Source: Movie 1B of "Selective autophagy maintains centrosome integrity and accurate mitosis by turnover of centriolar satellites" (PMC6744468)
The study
The authors use siRNA to deplete autophagy proteins such as ULK1 or ATG7 in cultured human U2OS osteosarcoma cells, and examine centrosomes, mitotic spindles and chromosome segregation.

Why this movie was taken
It is a control for the live imaging of mitosis. The label siSCR means control (non-targeting) siRNA. The cells stably express mRFP-α-tubulin (microtubules) and histone H2B-GFP (DNA). This file shows a single greyscale channel in one panel. The channel is not labelled; from the fibre-like signal it is most likely mRFP-α-tubulin, so the DNA would not be visible here. Z-stacks were taken on a fluorescence microscope with a ×40 objective every 5 min, starting 48 h after the first siRNA treatment, then deconvolved and projected. The printed clock runs from −10 to 75 min; in the paper, times are given relative to nuclear-envelope breakdown (NEBD). 18 frames. Scale bar 10 µm.

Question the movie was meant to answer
How are the microtubules and spindle poles arranged, and how do they change over time, in a control cell going through mitosis?

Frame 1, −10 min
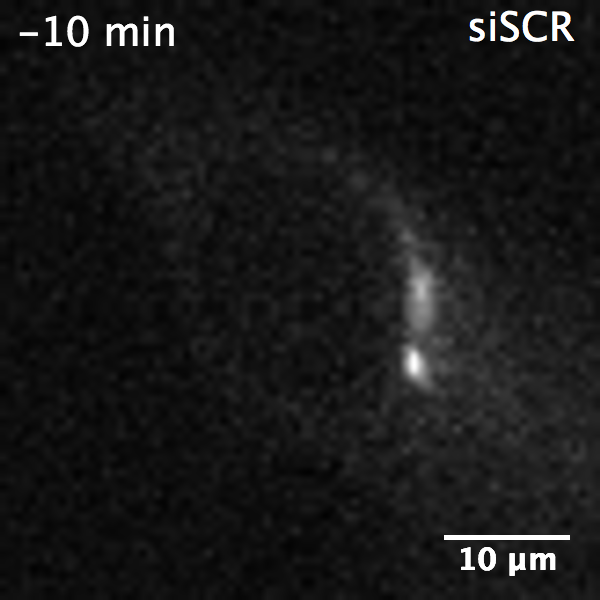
This U2OS cell is preparing to divide, and its duplicated centrosomes appear to have already begun moving apart along the nucleus while the envelope is still intact. The signal, most likely mRFP-α-tubulin, is concentrated in two bodies about 5-6 µm apart, one compact and bright, the other dimmer and elongated. A faint curved trail continues from the dimmer one along the edge of a dark area that is probably the nucleus, which excludes tubulin; the DNA is not visible to confirm this. The unequal pair could reflect asters of different size or depth, and individual centrioles cannot be resolved.

In human cells generally, centrosomes recruit extra γ-tubulin before mitosis and nucleate denser asters, while the motor Eg5 and nuclear-envelope dynein help separate them. After NEBD, microtubules reach the chromosomes, kinetochores attach, and motors and crosslinkers shape a two-poled spindle. Once every kinetochore is attached, the checkpoint releases anaphase, and the remaining midzone microtubules guide cytokinesis.

Because this cell received non-targeting siRNA, it sets the reference for pole number, spindle shape and timing against which autophagy-depleted cells are judged. The clock, 10 min before NEBD, fits prophase: the weak cytoplasmic signal suggests little polymer away from the poles, although contrast scaling may hide a faint interphase array.

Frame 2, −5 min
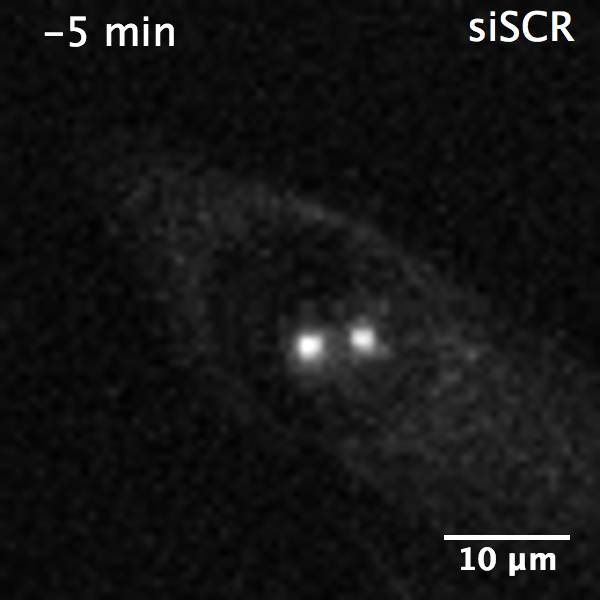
The cell now has two clear microtubule-organising centres of similar brightness. This fits two centrosomes maturing together late in prophase, each probably gaining γ-tubulin and nucleating a dense, short aster. The dimmer, elongated body has become a compact focus, so its earlier inequality was more likely due to orientation, depth or movement than a lasting difference in nucleating capacity.

The pair has moved several micrometres and turned, from the rim of the dark, probably nuclear, area to lie over its inner part. Since that area still excludes tubulin, the envelope is probably intact and the centrosomes sit on its upper or lower surface, perhaps carried by envelope-bound dynein; shifting or rotation of the cell could contribute.

Their projected spacing is about 4 µm, slightly less than before, so separation has not visibly advanced, though a gap in depth would be hidden. No spindle has formed, and the cell remains elongated, with faint tubulin in its cytoplasm, rather than fully rounded.

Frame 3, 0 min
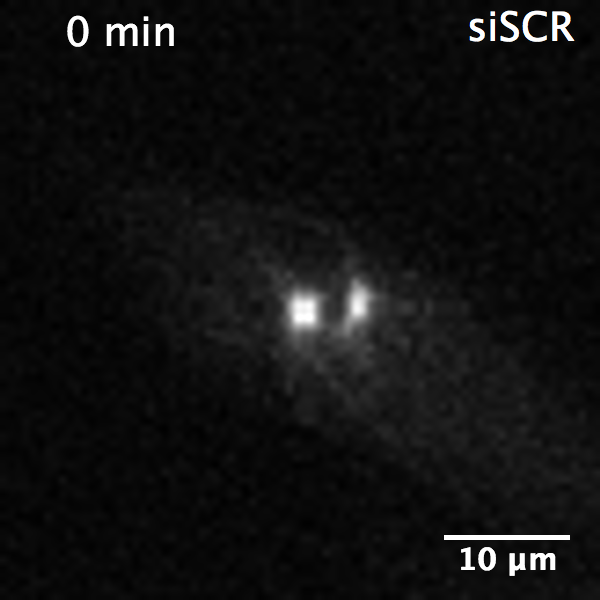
The cell is at nuclear-envelope breakdown by the clock, and tubulin has entered the nuclear area. Away from the asters, the signal there has risen from just under half that of the adjacent cytoplasm at −5 min to slightly above it. Display scaling cannot explain a reversal within one image, so the envelope has most likely become permeable, although the envelope itself is unlabelled. In the paired H2B-GFP recording of this same cell (Movie 1A), condensed chromatin still fills the oval nuclear outline, so the chromosomes have not yet been gathered.

The two centrosomes are building larger asters. One has become broader, while its partner has stretched roughly at right angles to the line joining them, and faint fibres fan from the pair. Rising γ-tubulin-driven nucleation probably feeds this growth, with microtubules beginning to probe for chromosomes.

The poles have shifted together by 2-3 µm but remain about 4 µm apart in projection, with a dark gap between them, so no bipolar spindle is evident. In human cells generally, centrosomes often enter prometaphase incompletely separated, and Eg5 then pushes them apart as the spindle assembles.

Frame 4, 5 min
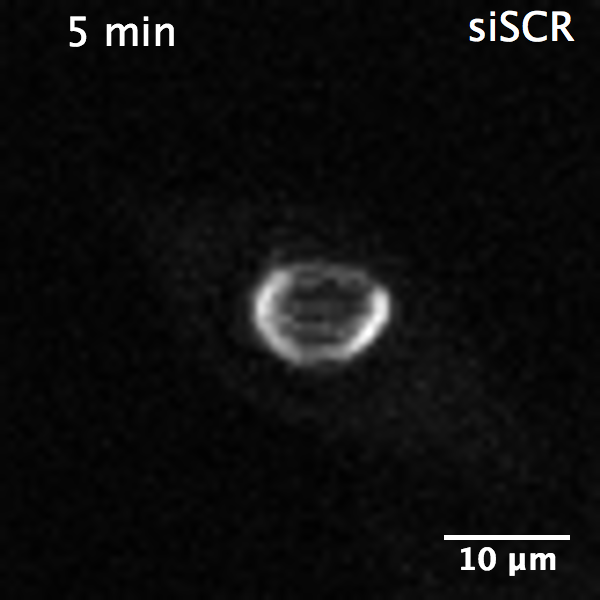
The cell has entered prometaphase and, within 5 min of NEBD, replaced its two compact asters with one closed, two-ended microtubule array, most likely an early bipolar spindle. Tubulin is densest in two opposing crescents about 8.5-9 µm apart, twice the earlier pole spacing. Their midpoint has barely moved, so the poles probably moved apart roughly symmetrically, as expected if Eg5 slides antiparallel microtubules between them, although rotation out of depth could add to the apparent separation.

Thinner arcs join the crescents around a dim interior crossed by faint fibres running end to end. The chromosomes do not simply fill this interior: in the paired H2B-GFP recording of this same cell (Movie 1A), about half of the DNA signal lies outside the array, in clumps along its two flanks, and the rest overlaps its middle. In human cells generally, early prometaphase chromosomes spread over the outside of the young spindle and attach along the sides of its microtubules before congressing (PMC5832872), which fits this arrangement. Deconvolution can also exaggerate a bright rim and hollow centre.

The poles are broad rather than sharply focused, and centrosomes cannot be picked out within them. The dimmer cytoplasm fits tubulin being drawn into the spindle, or display rescaling.

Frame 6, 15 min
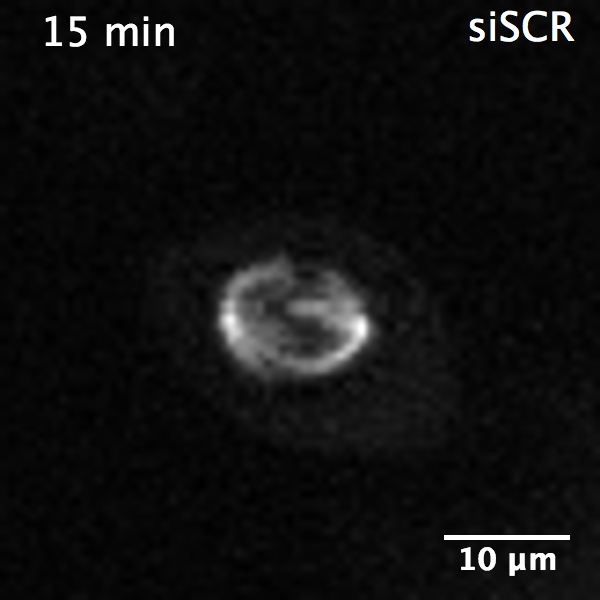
The cell has probably moved from prometaphase toward metaphase, and its spindle is maturing by focusing its poles and building thicker internal fibres. Tubulin that was spread along crescents about 5-6 µm across now peaks in spots about 4 µm across, and the poles are about 10.5 µm apart, against roughly 9 µm at 5 min. In human cells, dynein and NuMA gather microtubule minus ends into poles, and probably do so here.

The DNA is not visible in this channel, but the paired H2B-GFP recording of this same cell (Movie 1A) shows most chromosomes already gathered by 10 min into a plate across the spindle, about 3 µm thick at 15 min, with a few arms projecting. Congression was therefore largely complete within 10 min of NEBD.

A thick bundle has grown inward from one pole to about mid-spindle, where the plate lies, and fibres also fan from the opposite pole. These may be kinetochore fibres becoming bundled and stabilised, though attachment cannot be resolved. Dark patches persist in the interior and only partly match the plate. The outer arcs are uneven, with a gap and a short spur on one side, suggesting continuing microtubule turnover.

The spindle has drifted about 2 µm with little change in axis, while the faint cytoplasm looks less elongated, consistent with mitotic rounding. It remains bipolar, with no anaphase separation.

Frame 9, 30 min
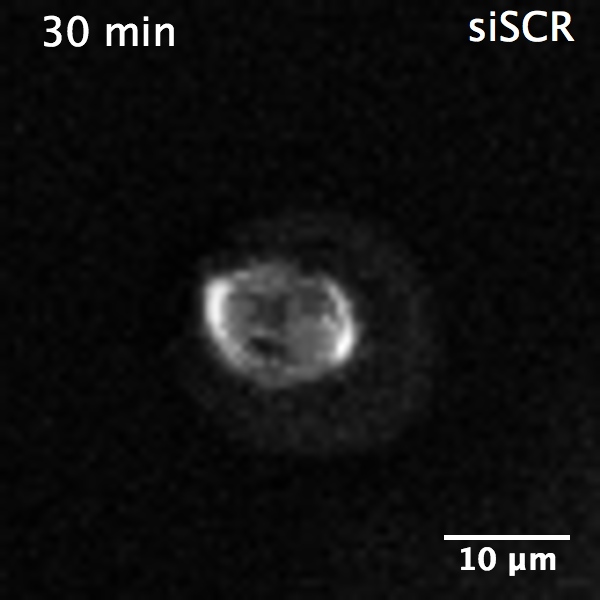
The cell is holding a bipolar spindle at nearly constant length, as expected in metaphase, when remaining kinetochore attachments are corrected and the checkpoint still blocks anaphase. Its poles remain about 10.5 µm apart, so inward and outward forces are probably balanced. In the paired H2B-GFP recording of this same cell (Movie 1A), the chromosomes stay in one plate throughout.

The spindle's microtubules have reorganised: the single thick bundle had gone by 20 min, and at 25 min a tubulin-poor band divided the interior into two half-spindles along the line of the plate. That band is now blurred by a more even, diffuse signal, perhaps fibres too fine to resolve. Both poles have widened from spots 2-4 µm across at 20 min into bands 5-6 µm across, so the focusing I noted at 15 min was not a lasting step; tilt in depth could also spread them.

The pole-to-pole axis has turned by roughly 10-15°, mostly before 25 min, while the plate swung about 25° between 15 and 20 min and then held. Dynein at the cortex pulling astral microtubules could do this, although whole-cell rotation is possible. The faint cytoplasm is now nearly circular, supporting completed mitotic rounding. The spindle sits off-centre, one pole close to the cell edge.

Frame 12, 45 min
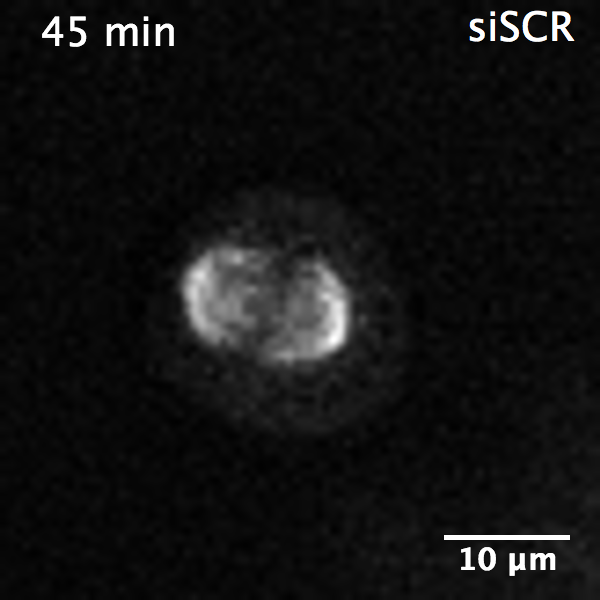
The cell is probably at the metaphase-anaphase transition, with its spindle starting to lengthen. Pole spacing was near 10 µm at 35-40 min and is now about 11.5 µm. In the paired H2B-GFP recording of this same cell (Movie 1A), the chromosome mass has broadened along the spindle from about 5 to 7 µm and shortened across it, without yet resolving into two sets. A plate tilting in depth could also look broader, but tilt alone would bring the poles closer in projection, whereas they have moved apart, so very early anaphase is the likelier reading.

Two facing half-spindles are again separated by a clear tubulin-poor equatorial band. It is not new: a similar band showed at 25 min and was blurred at 30-40 min, so changes in tilt or fibre density reveal and hide it. It lies over the chromosome mass, with kinetochore fibres probably filling the lobes on either side. The tubulin-filled half-spindles and absence of a bright midzone argue against advanced anaphase.

The spindle remains bipolar with little net turn since 30 min. The cell is still round, with no cleavage furrow.

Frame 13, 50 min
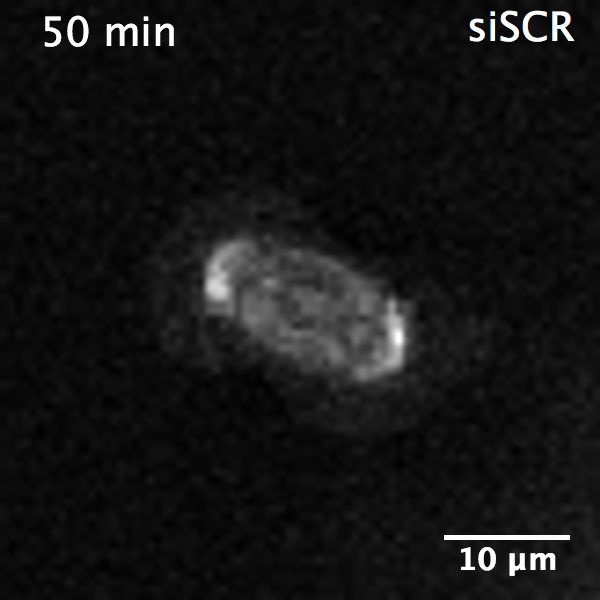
The cell is now in anaphase, lengthening its spindle and converting its centre into microtubules that lie between the separating chromosome sets. The poles have moved from about 11.5 to 15 µm apart while the spindle stays about 8.5 µm wide at its middle, a change too large to be tilt alone. This supports placing anaphase onset close to 45 min, so that step was probably real elongation. Midzone sliding and cortical dynein pulling on astral microtubules probably both contribute.

The tubulin-poor equatorial band has given way to a dim mesh running lengthwise, while the brightest tubulin is confined to caps at the poles. A narrow dark gap lies inside one cap. In the paired H2B-GFP recording of this same cell (Movie 1A), two compact chromosome sets now lie about 12 µm apart, each just inside a polar cap, with one in this gap and no chromatin visible between them, so the kinetochore fibres have already shortened. The mesh is not yet compacted into a bright midzone.

The faint cytoplasm is no longer round: the cell has lengthened from about 20 to 27 µm and is narrower at the equator than near one pole, suggesting early furrowing, though the membrane is not visible.

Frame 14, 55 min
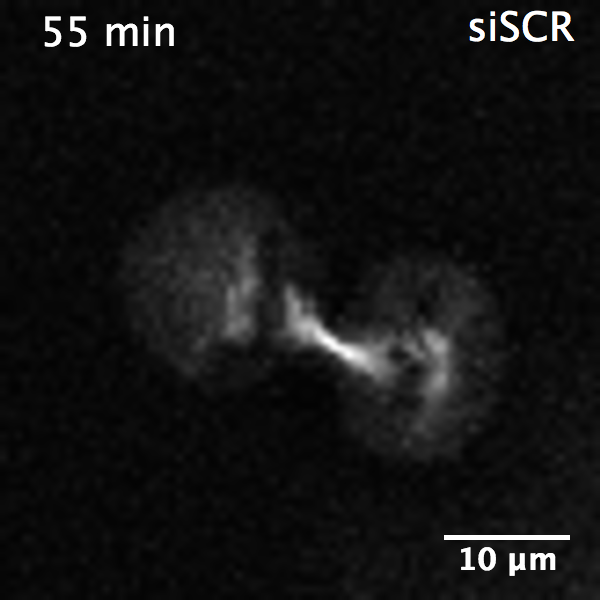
The cell is in telophase and cytokinesis: within 5 min it has gathered its broad midzone mesh into one dense bundle linking two rounded daughter bodies. Faint cytoplasmic tubulin now fills two lobes with almost none beside the bundle, confirming the furrowing suspected at 50 min. A mesh about 8 µm wide has become a waist of roughly 1 µm. PRC1 and centralspindlin probably crosslink overlapping microtubules there, while the unseen actomyosin ring squeezes them together.

The bundle flares toward each daughter and stops at a dark gap, with a dimmer microtubule array beyond. These gaps probably hold the separated chromosome sets, though the DNA is unseen.

The polar arrays are now about 16.5 µm apart, only some 1.5-2 µm further, so ingression has outpaced elongation. Their weaker signal fits disassembling kinetochore and polar fibres, although rescaling to the bright bundle could exaggerate it. The bundle has no visible central dark gap, so a mature midbody cannot be identified, and the daughters remain connected.

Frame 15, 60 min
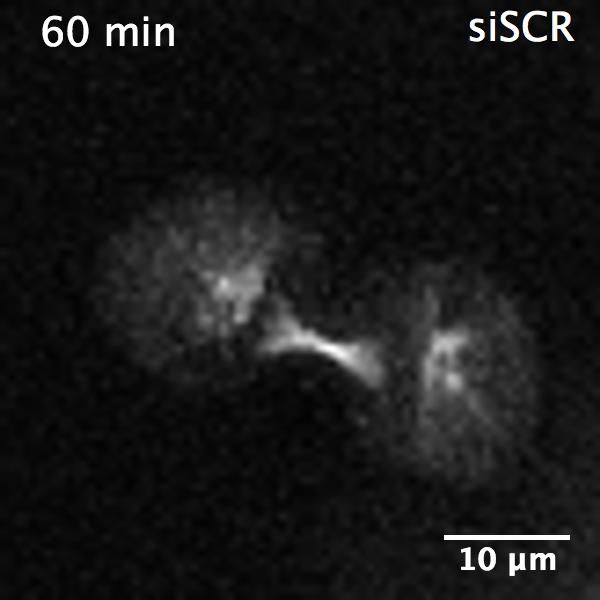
The two daughters are re-forming nuclei and rebuilding their own microtubule arrays while still joined by the midzone bundle. In the paired H2B-GFP recording of this same cell (Movie 1A), each chromosome set has changed within 5 min from a bar 4-5 µm thick to a disc about 9-10 by 13 µm. That is probably too abrupt for decondensation alone, so the daughters have probably also rolled in depth and now show their sets face-on.

This roll would also explain why each polar array has changed from an upright band into an irregular cluster, with a brighter spot that may be a centrosome: the clusters now overlie the discs. One daughter shows faint fibres running outward, which fits falling Cdk1 activity allowing longer, interphase-like microtubules. In that daughter a gap about 3 µm wide lies between bundle and polar cluster; it is only the bridge-ward rim of the chromosome disc, which extends under the cluster.

The faint cytoplasm now spans about 36 µm across the pair, up from roughly 31 µm, but the polar arrays have separated only about 1 µm further. Cell spreading and re-adhesion therefore probably contribute more than spindle elongation, although brighter rescaling could reveal more of the edges.

The bundle remains about 9 µm long but has bent and swung by about 10°. It still lacks a central dark gap, so midbody maturation and abscission cannot be shown.

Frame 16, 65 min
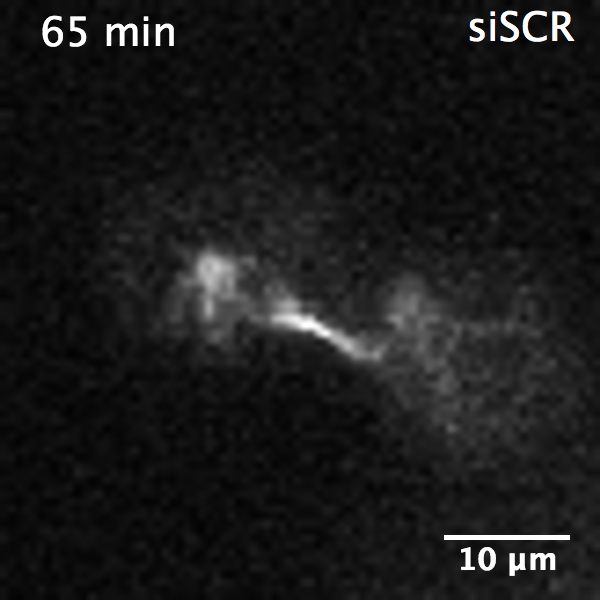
The daughters have reorganised so that each organising centre now lies between its nucleus and the bridge. In the paired H2B-GFP recording of this same cell (Movie 1A), the nuclei have moved from about 16 to 22 µm apart, while the tubulin clusters have come slightly closer, from 17.5 to 15 µm. Each cluster now lies about 4-5 µm from its nuclear centre, toward the bridge, one of them at the hollow of a kidney-shaped nucleus. Centrosome migration around the nucleus, nuclear movement and daughter rotation could each contribute. In HeLa and mammary epithelial cells, centrioles often move along the new nuclear envelope toward the bridge during cytokinesis (PMC2893098).

One focus is compact; in the other daughter it is a diffuse patch with a looser mesh and a faint fibre running outward, which could be an array dispersing toward interphase or one lying out of focus.

The bridge is still 8-9 µm long and about 1 µm wide at its waist, but its flares have narrowed, most clearly toward the daughter with the diffuse patch, where a thin, hooked end remains. Microtubules outside the crosslinked core have probably depolymerised or been drawn inward. No central dark gap is visible, so I still cannot identify a midbody or show abscission. The cytoplasm is dimmer and more spread out, consistent with flattening, though rescaling could contribute.

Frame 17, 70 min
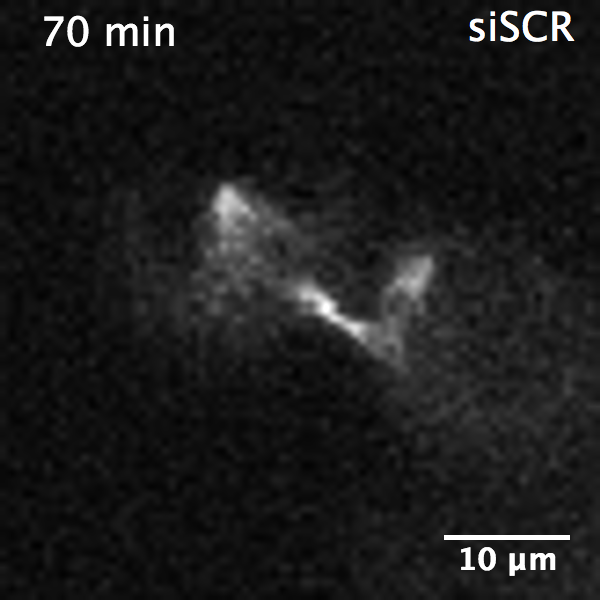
The two daughters are turning their old spindle poles into separate organising centres while the bridge between them persists. Its brightest part has shortened modestly, from about 8 to 7 µm, and now peaks in one knot beside a dimmer stretch, as crosslinked antiparallel microtubules might when the outer ones are lost. Its waist is still about 1 µm wide and there is no resolvable dark gap, so neither a mature midbody nor abscission is shown.

Both daughters now have a distinct focus, probably centrosomal, so the diffuse patch I saw at 65 min was more likely out of focus than dispersing. One focus has moved about 5 µm and the other about 3 µm to the same side of the bridge, yet they remain about 16 µm apart: this is sideways repositioning, not elongation. In the paired H2B-GFP recording of this same cell (Movie 1A), the first focus now sits deep in the notch of a strongly bent nucleus, while the other stays on the bridge-facing side of its nucleus. Migration along the nucleus or rotation of the daughters could explain this.

Curved fibres now link one focus to the bridge's flared end, while the other daughter has a finer, speckled mesh, consistent with rebuilding interphase arrays.

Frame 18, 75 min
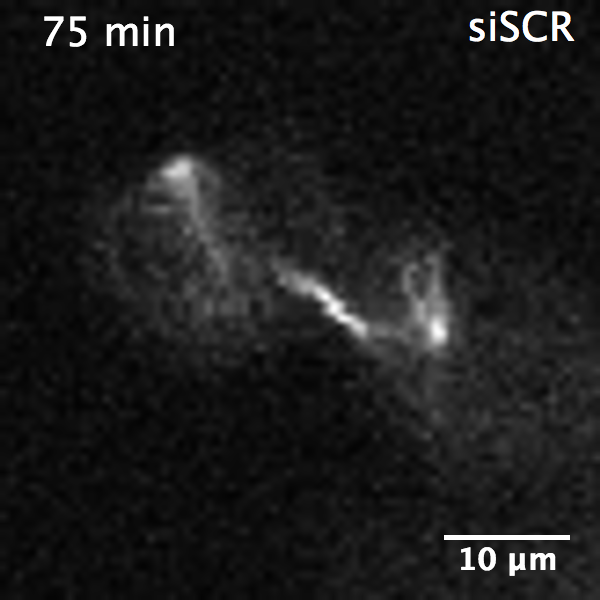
The daughters are now extending long microtubules from their own organising centres, as expected when falling Cdk1 activity restores interphase-like dynamics. One focus sends a curved bundle about 7-8 µm toward the bridge, and faint fibres frame a darker area beside it, where the paired H2B-GFP recording of this same cell (Movie 1A) shows a lobe of the nucleus. The other bears two thin fibres and a faint link to the bridge.

Each focus has shifted by 4-5 µm, widening their spacing from about 16 to 24 µm, while the bridge's brightest region has barely moved and the nuclei in Movie 1A are only about 1 µm further apart. The first focus has passed from its nucleus's notch to the side away from the bridge, and the other remains on the bridge-facing side. Centrosome migration around the nucleus is therefore likelier than spreading or spindle elongation, although the second focus could be a different spot brightening, because tubulin signal persists near its old place.

The bridge keeps a compact bright core without a resolvable midbody gap or break, so abscission is not shown. In human cells it often comes an hour or more after furrowing. This control kept two dominant poles throughout and began anaphase around 45 min after NEBD. This channel cannot show segregation, but in Movie 1A the two nuclei carry nearly equal H2B signal, with no chromatin visible in the bridge.

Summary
This control U2OS cell turned two microtubule-organising centres into one bipolar spindle, then divided its microtubules between two daughters. At −10 to 0 min, two foci, probably maturing centrosomes, lay only 4-6 µm apart, and at 0 min tubulin entered the nuclear area. By 5 min they had become opposing poles about 9 µm apart, probably pushed by Eg5. From 15 to 40 min the spindle stayed near 10 µm long while its internal fibres reorganised, its pole widths fluctuated and its axis turned, mostly before 25 min. The paired H2B-GFP recording of this same cell (Movie 1A) shows a chromosome plate from 10 min, so this was mostly metaphase. At 45 min the spindle began to lengthen, probably marking anaphase onset; by 50 min the poles were 15 µm apart. At 55 min furrowing had gathered the midzone into one bundle, which crosslinkers such as PRC1 probably stabilise. From 60 to 75 min the bridge lost its flares but kept a waist about 1 µm wide, while each daughter rebuilt an array around its own mobile focus. Abscission was not seen.

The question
The movie answers this well for pole number and timing. Microtubules are arranged around two dominant poles throughout: paired foci before and at NEBD (−10 to 0 min), a two-ended spindle (5-45 min), separating polar caps (50 min), then one array per daughter joined by a bridge (55-75 min). No extra pole is visible. By contrast, the siULK1 cell in Movie 2B appears still to hold an irregular, multi-focal spindle at 210 min. The 5, 45 and 60 min frames show the main states, and 40-50 min brackets the start of elongation. Centrosome or centriole number cannot be counted, because the poles are often broad crescents and depth is projected. Chromosomes are unseen in this channel; Movie 1A shows alignment and nearly equal H2B signal in the two daughters. NEBD timing comes from the clock, supported by tubulin entry, and one cell cannot show how variable controls are.

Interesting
First, the centrosomes were only about 4 µm apart at NEBD, and the poles reached about 9 µm within 5 min. The cell may complete separation in prometaphase; insufficient separation before NEBD has been linked to more attachment and segregation errors (PMC7262599), yet this cell built a plate within 10 min and segregated evenly. I am moderately sure, since depth could hide spacing. Measuring three-dimensional spacing with a centrosome marker, alongside H2B-GFP in many cells, would test whether it predicts lagging chromosomes.

Second, the poles focused at 15-20 min, were broad bands at 25-30 min and were narrower again at 35-40 min, though less evenly. Pole focusing may fluctuate in normal cells, which matters when judging pole defects after autophagy depletion. I have low to moderate confidence, because tilt could mimic it. Faster imaging with pericentrin and NuMA markers would separate the two.

Third, both daughters' foci moved to the bridge side of their nuclei by 65 min, and then one crossed to the far side, so the foci went from 16 to 24 µm apart between 70 and 75 min while nuclei and bridge core barely moved. Centrioles are known to be mobile along the nuclear envelope at this stage (PMC2893098). I am fairly sure of the movement, and centrosome migration now seems its likeliest cause, though daughter rotation could contribute. Tracking centrin with nuclei and membrane, with dynein or adhesion inhibited after anaphase, could test this.

